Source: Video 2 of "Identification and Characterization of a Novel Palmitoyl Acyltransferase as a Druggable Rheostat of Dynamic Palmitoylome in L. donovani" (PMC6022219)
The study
Palmitoylation is the attachment of a 16-carbon fatty acid to cysteines of proteins by palmitoyl acyltransferases. The authors catalogue these enzymes in L. donovani, predict which parasite proteins are palmitoylated, and use the inhibitor 2-bromopalmitate (2-BMP) to ask what the modification does in promastigotes, the flagellated stage grown in culture.

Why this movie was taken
It is the drug-treated half of a pair; Supplementary Video 1 shows untreated parasites. Mid-log promastigotes (strain AG83) were kept in 2-BMP for 72 h, washed twice, resuspended in PBS and filmed live on a Nikon Ti Eclipse microscope. The 2-BMP concentration for this assay is not stated. The movie is a single greyscale transmitted-light panel, with no fluorescent marker described, showing a parasite with its flagellum. There are 190 frames of 228 by 252 pixels. No clock or scale bar is visible in the frames supplied; the frame interval is not given. The methods mention 60 s for the beat analysis, but do not say this file covers that period.

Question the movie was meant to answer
How do the flagellum and cell body of a 2-BMP-treated promastigote behave over time, including any beating, its waveform, and any movement of the cell?

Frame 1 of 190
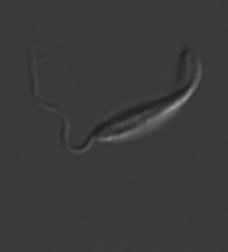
This is a single Leishmania promastigote, whose one flagellum emerges from a pocket at the anterior end and normally pulls the cell along flagellum first. In other work on these parasites, dynein motors slide the doublets of a 9+2 axoneme, stiffened by the paraflagellar rod. Symmetric waves running from tip to base drive forward swimming, while asymmetric base-to-tip beats turn the cell [PMC7595685]. Palmitoylation helps anchor proteins to membranes, including a flagellar calcium-binding protein that leaves the flagellum of 2-bromopalmitate-treated Trypanosoma cruzi [PMC6119340]. Treatment for 72 h could therefore disturb flagellar assembly, signalling or beating. However, the drug also hits many other proteins, so a defect would not by itself pinpoint palmitoylation.

Here the cell keeps the slender promastigote form, with a posterior that bends round, and it still carries a long flagellum. The drug has therefore not stripped this cell of its flagellum or rounded it up. The flagellum holds several bends: a tight U close to the body, then opposing turns, and a nearly straight distal stretch. That uneven shape could be a wave caught in passage, an irregular beat or a fixed bend; one frame cannot separate them. The faint streak beside the posterior is probably the inner edge of the bent cell body, lying slightly out of focus.

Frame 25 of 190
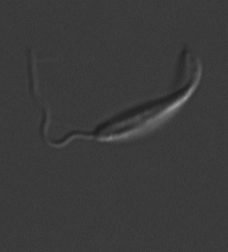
The axoneme is still able to move, because the flagellum holds its bends to about frame 14 and then shifts them quickly between frames 15 and 21. The fixed-bend reading is therefore ruled out for this part of the flagellum. By frame 19 the U beside the body has moved from about one fifth to over one third of the way along the flagellum, and the opposing turn has moved outward with it. A new opposite arch rises at the base by frame 18 and then flattens. Bends thus travel base-to-tip, the direction of the reverse beat rather than the tip-to-base swimming wave. They stop there, and the new shape is held at frame 25.

A brief burst of dynein-driven sliding that then stalls is the likely cause. Release of a stuck segment would less easily shift two bends together and make a third at the base. In other Leishmania cells, a stalled wave that reverses also creeps tipward before a full reverse beat begins [PMC7595685], so this need not be a complete beat. The distal flagellum and body barely move, so the shift gives no propulsion; the tip, body or both may be adhering to the glass.

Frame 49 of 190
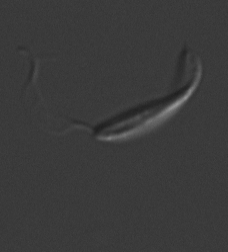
The flagellum switches from a stall to active beating, so dynein-driven sliding can restart in this 2-BMP-treated cell. Apart from a slight straightening near the base by frame 29, it holds its bent shape until frame 41. By frame 45 most of its length has faded to faint arcs, probably because it sweeps through several positions during one exposure, although tilting out of focus could contribute. At frame 49 the basal part is sharper and arched to the opposite side, while the distal part, straight before, now curves and its tip turns aside.

Activity therefore reaches the distal axoneme, which argues against the tip being firmly stuck, as I suggested earlier. The body stays put, so it is probably anchored to the glass and the beat gives no visible propulsion. Wave direction cannot be read from these blurred shapes. The stop-and-go pattern suggests unstable beat control rather than motor loss, but 2-BMP is not shown to be the cause.

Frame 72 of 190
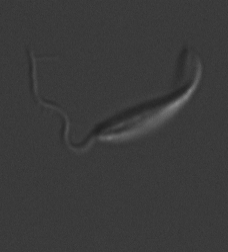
The beat winds down and the flagellum settles into a held, bent posture. At frame 53 the middle and distal flagellum is already sharp while the base is still blurred, so the base is probably the last part to slow. By frame 57 the tip has straightened and a deep U has formed beside the body. The two bends beyond it keep moving outward in shrinking steps from frame 54 to about 64, and the shape then barely changes through frame 72. This slow tipward drift suggests that bends leave the base and run base-to-tip as the bout ends, the reverse-beat direction.

The final shape closely matches frame 1, so this flagellum may have a preferred resting shape. It is not the only one it can hold, because frames 22 to 41 were spent with the U farther out and a shallower base. Dyneins locking wherever the wave stopped would explain the return to the first shape less readily than a regulated arrest or built-in curvature. Some paralysed Leishmania mutants do hold a static bend without beating [PMC7595685]. One recurrence could still be chance. The body remains in place, so this bout of beating has produced no visible swimming.

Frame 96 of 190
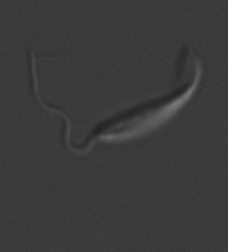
The flagellum stays arrested through this whole interval, keeping the deep U beside the body, the opposing turns and the straight distal stretch. Counting from about frame 57, this is the longest hold so far, though without a frame interval it cannot be put in seconds.

A flagellum whose dyneins had simply let go should spring toward its relaxed shape. Bends this stable therefore suggest that attached motors or other links between doublets hold them, that the curvature is built in, or that parts of the flagellum stick to the glass. The long hold does not separate these, but this arrest need not be permanent, since the cell restarted after earlier pauses.

The body does not travel. The elongated internal feature near its anterior end, possibly the flagellar pocket region, gradually shortens and blurs, but the flagellum also softens slightly, so a small focus drift or roll is likelier than internal remodelling.

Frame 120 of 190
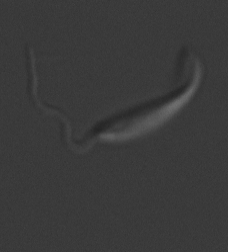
The axoneme restarts after its long arrest, beats briefly, then settles back into nearly the same resting posture. The flagellum holds its shape through frame 100. At frame 101 the base and middle have blurred, probably from fast sweeping, while the distal half is still sharp and straight; the tip turns aside only over the next few frames. Motion therefore appears first in the proximal and middle axoneme here. The middle stays faint to frame 108, and by frame 109 the whole length is visible again, running almost straight from the body. A U then forms at the base and deepens, the opposing turn moves outward, and the distal part straightens through frame 120.

This settling is much slower than the beat and ends close to the posture seen before the bout, so chance is now a weaker explanation. It favours built-in curvature or a regulated arrest; simple sticking to glass would require repeated reattachment in almost the same shape. The outward drift again points base-to-tip as active sliding wanes, although passive elastic recovery could contribute.

The body still does not travel, so this bout also gives no visible propulsion. Wave direction during the fast beat remains unresolved.

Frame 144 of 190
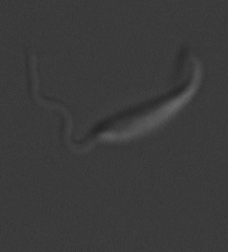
The flagellum stays arrested after its last bout, with no new beat visible: the deep U beside the body, the opposing turns and the nearly straight distal stretch all persist. This second long hold in nearly the same posture adds support for a preferred resting shape, through built-in curvature or a regulated arrest, over dyneins locking at a random point in the wave.

The hold is not perfectly rigid. The middle turns become slightly squarer toward frames 132 to 136, then ease back by frame 144, while the U hardly shifts. With no wave travelling along the axoneme, this is probably passive flexing or weak residual sliding. A slight focus drift, which also broadens the flagellum, could exaggerate it. If the flexing is real, the middle flagellum is not firmly glued to the glass. The body remains in place, so the cell still does not swim.

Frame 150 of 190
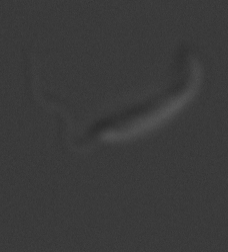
The flagellum remains arrested, and no new beat begins here. It keeps the deep U beside the body, the opposing turns and the nearly straight distal stretch through frame 148. In frames 149 and 150 it fades, but the same outline can still be traced in the same place.

The body and curled posterior soften at the same time, so a focus change is the likeliest cause, rather than renewed dynein activity. In the bout around frames 104 to 108 the fading was uneven, with the middle lost while the distal part stayed visible as a displaced arc, which fits sweeping better. The whole cell lifting slightly from the glass could look similar to a focus change, and nothing else in view can separate the two.

The apparent loss of internal detail near the anterior end is therefore not evidence of remodelling. The cell still does not travel, and the resting posture has now lasted through this second long hold.

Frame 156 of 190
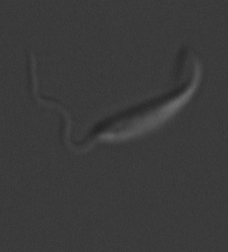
The flagellum is still arrested, and the parasite shows no new beat or travel. It stays faint through frame 154, then flagellum, body and curled posterior all sharpen together in frames 155 and 156. The deep U beside the body, the opposing turns and the straight distal stretch come back in the same places.

This supports the earlier reading that the fading was a focus change rather than sweeping. A beat would be unlikely to blur the still body equally and leave every bend where it was. The cell lifting and settling back is not excluded, but it would have to return with almost no sideways shift.

The body interior is still soft, with at most a hint of the internal feature near the anterior end, so this focal level does not show whether that feature has changed. The arrested posture therefore spans this whole hold, although small movements during the blurred frames could have been missed.

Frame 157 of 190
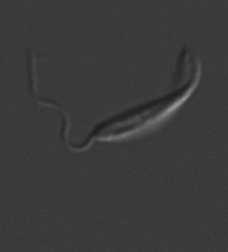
The flagellum stays arrested, and the parasite neither beats nor travels in this single-frame step. Body, flagellum and posterior all sharpen together, while the deep U, the opposing turns and the straight distal stretch keep their places, so this is a further focus change. The apparent break where the middle flagellum meets the distal stretch is probably a loss of shadow contrast at that bend, because the axoneme continues in line on both sides.

The elongated internal feature in the anterior half is now clear, much as it was at the start of the recording, so its fading was optical and not remodelling. It could be the flagellar pocket region, but its length also allows another organelle, and nothing here identifies it.

The streak beside the posterior now reads as the inner edge of a broad, bent posterior. Faint internal texture lies between it and the strong outer edge, as expected for cell body rather than for a separate process or a folded tail.

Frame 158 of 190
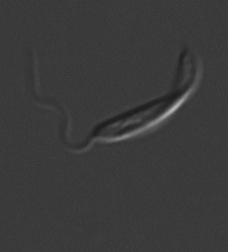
The flagellum remains arrested, with no new beat or travel: the deep U, the opposing turns and the straight distal stretch all persist. The flagellum fades and broadens while detail inside the body becomes clearer, so the focal plane has probably moved through the thicker body and away from the thin axoneme. The middle flagellum now runs unbroken into the distal stretch, which confirms that the apparent gap at frame 157 was lost contrast and not a break.

Several elongated features are now distinguishable in the anterior half. They could include the flagellar pocket region or other organelles, but nothing here identifies them, and their appearance within one frame points to focus rather than remodelling.

The posterior shows more clearly as a broad lobe with faint internal texture, its inner edge now as distinct as the outer one. This supports reading it as the bent end of the cell body itself.

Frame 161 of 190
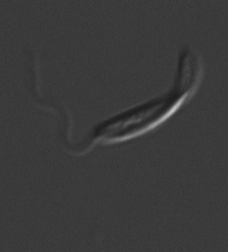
The flagellum stays arrested, and the parasite neither beats nor travels. Its deep U, opposing turns and straight distal stretch hold their places to within a slight shift, while the whole flagellum fades steadily from frame 158 to 161. A beat should displace bends or blur some parts more than others, so continued focus drift explains this better, although very weak movement could be hidden in so faint an image.

The elongated features inside the anterior body keep their arrangement over these frames, which supports stable internal structures at this focal level and gives no sign of remodelling, but still does not identify them.

The posterior keeps its lobe shape, but its outer edge dims while the adjoining body edge stays strong and now ends more distinctly at the bend. The curved posterior therefore probably lies at a different height from the mid-body, as a tail curling out of plane would; a shape change is less likely.

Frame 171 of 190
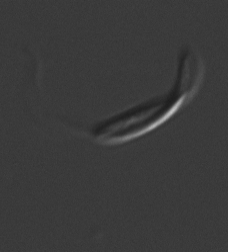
The flagellum leaves its long arrest and starts another bout of movement, so the dynein motors can still be switched on late in the recording. It keeps its resting bends through frame 166. At frame 167 the middle fades first, while the U beside the body and the straight distal stretch are still faintly in their resting places. By frame 168 the U is gone, the base continues roughly along the body axis, the middle has almost vanished, and the distal part is a faint arc with its tip turned aside.

This uneven, displaced fading fits fast sweeping, as around frames 101 to 108, and not focus drift alone, because the body's outline stays nearly as sharp. The distal arc stays similar through frame 171, so it is probably where a rapidly repeating beat lingers during each exposure, although a held, tilted posture could look alike. Its resemblance to the earlier bout suggests a stereotyped beat that is switched on and off. Wave direction is unresolved, and the body, probably anchored, still does not travel.

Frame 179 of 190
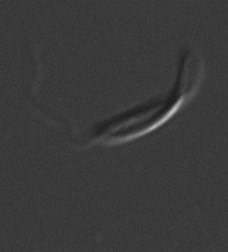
The bout of beating dies down and the flagellum begins settling toward its resting shape again. From frame 171 to 175 most of it stays too faint to trace, but the base leaves the body at slightly varying angles and the distal arc curls more tightly, its tip hooking aside. This fits continued activity and makes a held, tilted posture less likely.

By frame 176 the whole length is traceable as a wavy line, so sweeping has probably slowed or stopped. By frame 177 the base has swung to the opposite side and started a U beside the body; the U deepens to frame 179 as the tip straightens. This resembles the endings near frames 53 to 64 and 109 to 120, and this third return further favours built-in curvature or regulated arrest over dyneins locking at random.

From frame 177 to 179 the U and the opposing turn beyond it both shift outward, so the slowing bends again run base-to-tip. How the U first arose between frames 176 and 177 is unclear: it could form at the base, or be a bend that moved in from farther out. The body, probably anchored, still does not travel.

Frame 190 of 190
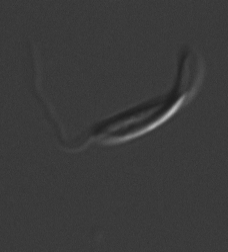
The axoneme fires again before its settling is complete, so the quiet I described at frame 179 was only a short pause. The U persists through frame 181, but by frame 183 most of the flagellum has faded. By frame 185 the base points along the body axis and the tip hooks aside, as in earlier bouts.

The flagellum then slows enough to follow. At frame 186 it is wavy. By frame 188 a new U stands beside the body while an older bend persists farther out, and by frame 190 both have shifted toward the tip. The U therefore probably forms at the base, and the bends run base-to-tip, the reverse-beat direction, at least as this bout ends; unseen movement between frames could still mislead.

The final shape has lost the sharp middle turns, so the resting posture is only approximate or not yet reached. The body never travels, but one probably anchored cell cannot show that 2-BMP causes the intermittent beating.

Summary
This promastigote has one flagellum, in which dynein-driven sliding in the axoneme produces bends. In other work, tip-to-base waves pull the cell forward and base-to-tip beats reorient it [PMC7595685]. Here the flagellum works in bursts separated by arrests. It holds its first shape to about frame 14, shifts its bends outward during frames 15 to 21, and holds the shifted shape to 41. It beats from about 42 to 53 and settles by 64 into a deep U beside the body, opposing turns and a nearly straight tip. That posture, close to the one at frame 1, holds until frame 100. A bout from 101 to 108 ends in slow settling through 120, and a second long arrest lasts to 166, with focus changes during frames 149 to 161. Bouts follow around frames 167 to 175 and 182 to 186. The motors can therefore still be activated, but activity is not sustained. The body, probably anchored to the glass, and its bent posterior stay in place throughout. No frame interval is given, so durations are unknown.

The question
The movie answers this partly. The flagellum is present and beats intermittently: it is still in about half of the frame-to-frame steps. In the untreated movie (Supplementary Video 1) it is still in none of the first 110 steps, before focus declines, and swings more widely. The untreated body does not travel either, so lack of swimming here is not a treatment difference. The waveform during full beating is unresolved because the flagellum blurs. Whenever bends can be followed (frames 15 to 19, 54 to 64, 111 to 120, 177 to 179 and 186 to 190) they move base-to-tip, suggesting reverse-type bends as beating fades. Beat frequency cannot be given. With one cell per condition, the contrast fits a drug effect but cannot prove it. The two movies also show bodies of almost identical outline and orientation, so it should be confirmed that they are different cells.

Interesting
The flagellum returns to a similar bent posture after several bouts (by frames 64 and 120; less completely by 179 and 190), yet it also held a different shape at frames 22 to 41. A calcium-regulated arrest or built-in curvature could explain the preference; some paralysed Leishmania mutants hold static bends [PMC7595685]. I am confident of the recurrence, but not of its cause. Varying calcium and cAMP, which reverses the wave in demembranated, ATP-reactivated L. donovani [PMC5110981], would test it.

Bends drift tipward as each bout ends. Treated cells might favour the reverse beat, or tip-to-base waves might stall and reverse, as happens when other Leishmania cells switch beat type [PMC7595685]. I have moderate confidence in the direction and low confidence in the cause. High-speed imaging of many free-swimming treated and untreated cells would resolve both.

Beating stops and restarts without an obvious trigger. Limited energy supply is one possibility, because standard PBS lacks glucose; unstable signalling, for instance from a mislocalised flagellar protein, or mechanical resistance from an anchored body are others. If the untreated cell was filmed under the same conditions, its steady movement on an equally stationary body makes PBS or anchoring alone less likely. The intermittency is clear, its cause a guess. Adding glucose, measuring ATP and testing palmitoylation-deficient mutants would separate these.

